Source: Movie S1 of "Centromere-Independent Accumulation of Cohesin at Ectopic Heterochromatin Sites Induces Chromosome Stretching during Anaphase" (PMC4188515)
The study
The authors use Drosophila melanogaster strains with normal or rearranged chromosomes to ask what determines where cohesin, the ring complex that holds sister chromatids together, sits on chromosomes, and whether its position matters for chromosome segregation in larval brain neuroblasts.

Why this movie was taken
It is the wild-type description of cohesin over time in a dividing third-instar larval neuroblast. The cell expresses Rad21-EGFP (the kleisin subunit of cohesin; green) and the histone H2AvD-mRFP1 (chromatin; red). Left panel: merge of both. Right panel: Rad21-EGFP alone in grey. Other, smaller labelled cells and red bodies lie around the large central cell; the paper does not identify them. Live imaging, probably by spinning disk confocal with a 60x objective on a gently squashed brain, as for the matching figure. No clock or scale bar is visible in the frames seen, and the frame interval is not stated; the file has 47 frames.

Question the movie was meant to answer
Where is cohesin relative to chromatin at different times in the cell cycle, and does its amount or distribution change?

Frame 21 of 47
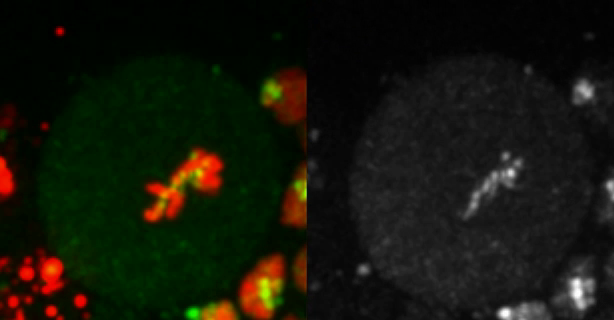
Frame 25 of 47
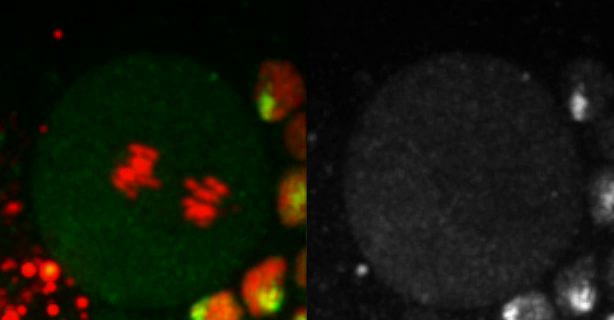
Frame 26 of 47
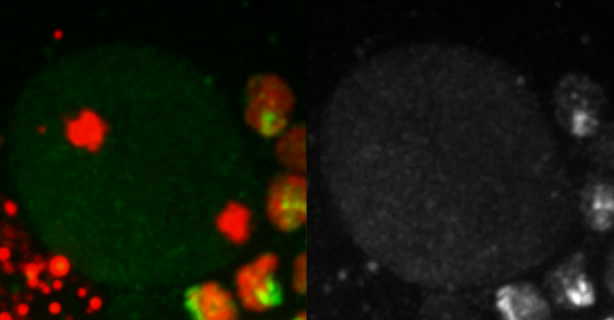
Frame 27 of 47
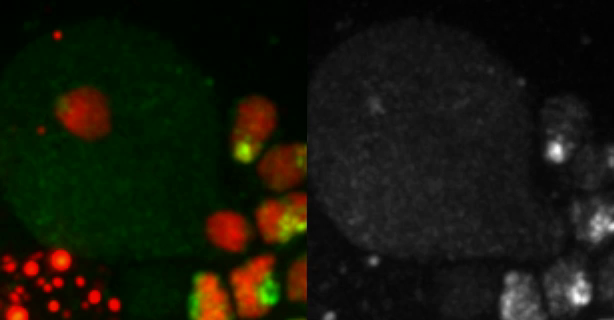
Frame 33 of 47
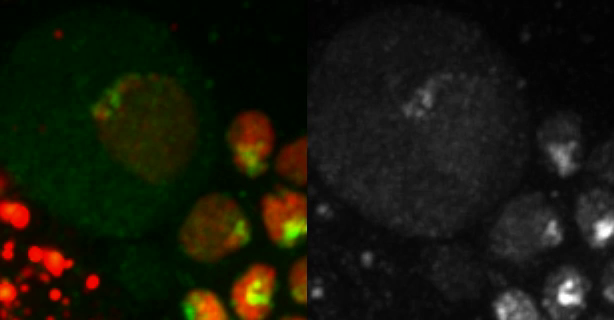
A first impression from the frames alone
Cohesin returns to probable pericentromeric chromatin before a nuclear cohesin pool is visible. Seen: no Rad21 is detectable on either set at frame 26. A faint patch sits on the poleward side of the neuroblast's set at frame 27 and strengthens through 28-31, while diffuse Rad21 in the nucleus does not exceed the cytoplasm until about 29-30. Known: cohesin is loaded by Nipped-B and usually accumulates after nuclei re-form. Inference: a loader or receptor at pericentromeric chromatin may capture scarce uncleaved Rad21 as the envelope closes, or a small protected fraction below detection survives anaphase and seeds the foci. If so, pericentromeric position would be set, or remembered, before bulk import.

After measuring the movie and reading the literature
Cohesin returns near centromeres as nuclei re-form
In one dividing fly brain stem cell, a patch of cohesin reappears at the pole-facing edge of the chromosomes one to two frames before the rest of the new nucleus looks richer in cohesin than the cytoplasm, but its sister nucleus shows no clear lead and the movie cannot tell whether cohesin entered the nucleus first.

Whether cohesin entered the nucleus before the patch formed could not be tested: there is no import reporter, no centromere marker, no z-volume and no stated frame interval. What follows concerns one division and its two daughter nuclei.

Cohesin is cleaved at anaphase and must be reloaded. In the neuroblast nothing rises above cytoplasmic noise at frame 26. At frame 27 a poleward patch appears, nearly twice the brightest cytoplasmic spot (62.7 against 36.0), and persists. It lies on the chromatin edge. Nucleoplasm clearly exceeds cytoplasm only at frame 29 (1.14-1.22 across 27 analysis choices). The first reader's order is therefore visible in this neuroblast. The merged panel exaggerates it by under-reading green on bright red, but the grey panel keeps a smaller delay.

The order is weaker than it looks. Relative exclusion eases in the same step as the patch appears, from about 0.84 to 1.01 by local ring or 0.88 to 0.96 by whole-cell cytoplasm. Against my reading, absolute nucleoplasm rises little then (+1.2), and decondensation could account for the easing. The non-patch gain at 27 is 2,600-8,500 units against about 6,100 in the patch, so the larger share is undecided (arithmetic on). In the GMC the patch is marginal at 27 and clear at 28, when its pool is 1.05 by bulk and 1.14-1.26 by ring: no clear lead. So 1 of 2 nuclei shows it.

Other material does not repeat the lead. Movie S2 could not be measured reliably (failed control); the wapl movie S3 is noisy. In Fig S4A, one cell has a faint nuclear pool at five minutes and distinct foci beside CID at ten. Fig 2A shows haze and spots together at five minutes. The loader Nipped-B fills new nuclei before its foci sharpen in two nuclei of S4. HP1 is concentrated on part of the new nucleus at 6:30, so a heterochromatin landmark is available early.

The most economical explanation is ordinary Nipped-B-dependent loading at heterochromatin while import begins, with a concentrated spot crossing detection before a dilute pool. That cause is inferred. A true local capture before import remains possible at about one in ten. A surviving seed has no positive evidence.

The paper already reports early pericentromeric accumulation by preferential loading; the order is not discussed in the passages read. Human work shows telophase import and immediate binding and dependence on transport factors. What is left as new is a one-to-two-frame lead in a single neuroblast.

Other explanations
(1) Real local capture before Rad21 import, about 12%. For: neuroblast order (1 of 1 neuroblast here) holds across 27 analysis choices; HP1-EGFP is already concentrated on part of the new nucleus at 6:30 (Fig S5), so heterochromatin identity is present early. Against: no clear lead in the GMC; Fig S4A shows the opposite order at its sampling. Rad21-EGFP is driven by a tubulin promoter over a Rad21 mutant, so scarcity is doubtful (inference).
(2) Protected residue surviving anaphase and seeding foci, about 5%. For: a residue below threshold cannot be excluded. Against: no spot at frames 25-26; Fig 4 wild-type signal falls to baseline within about 2 min.
(3) Focus or z-position determines when patch or pool is seen, about 5%. For: projection settings of this movie are not stated. Against: the patch persists from 27 on.
(4) Patch off chromatin or red bleed-through, about 3%. Against: within the chromatin mask, red not raised there. Merged-panel artefact explains only part of the apparent delay.

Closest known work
Nearest: PMC4188515 (source; passages and figures opened): same cells and marker, early pericentromeric Rad21 by preferential loading. Left over: only a 1-2 frame lead over visible nuclear enrichment in one neuroblast.
PMC11716112 (passages opened): HeLa; STAG1-cohesin is imported in telophase and immediately binds chromosomes; Cohesin-STAG2 enrichment starts at envelope assembly; Nup153 needed. Differs: human cells, no pericentromeric focus in passages read.
PMC12807859 (passages opened): Rad21 excluded from post-mitotic nuclei without RanGAP1 or Nup93. Differs: human, fixed.
PMC3627958 (passages opened): yeast; Scc2 and cohesin load at centromeres then spread. Differs: loader absent there from anaphase to late G1; centromere-driven.
Abstract openings only: PMC12604858 (Scc1 returns in yeast telophase after DNA breaks), PMC2662427 (HP1 and human pericentromeric cohesin).

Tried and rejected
My first version said the GMC pool exceeded cytoplasm at 27 (1.18). Its ring included gaps between cells: restricted to cell area it is 1.02-1.06, and against bulk neuroblast cytoplasm 0.89. I withdraw the claim of reversed order. First tracking jumped to neighbours from frame 29; discarded. S2 hand ROIs failed their control (1.31 in an anaphase frame with no nucleus); not used. The C(2)EN half of S2 has no chromatin marker, so sisters could not be assigned. Figure stills were judged by eye. Movies S5-S9 carry H2Av alone by their captions and were not opened.

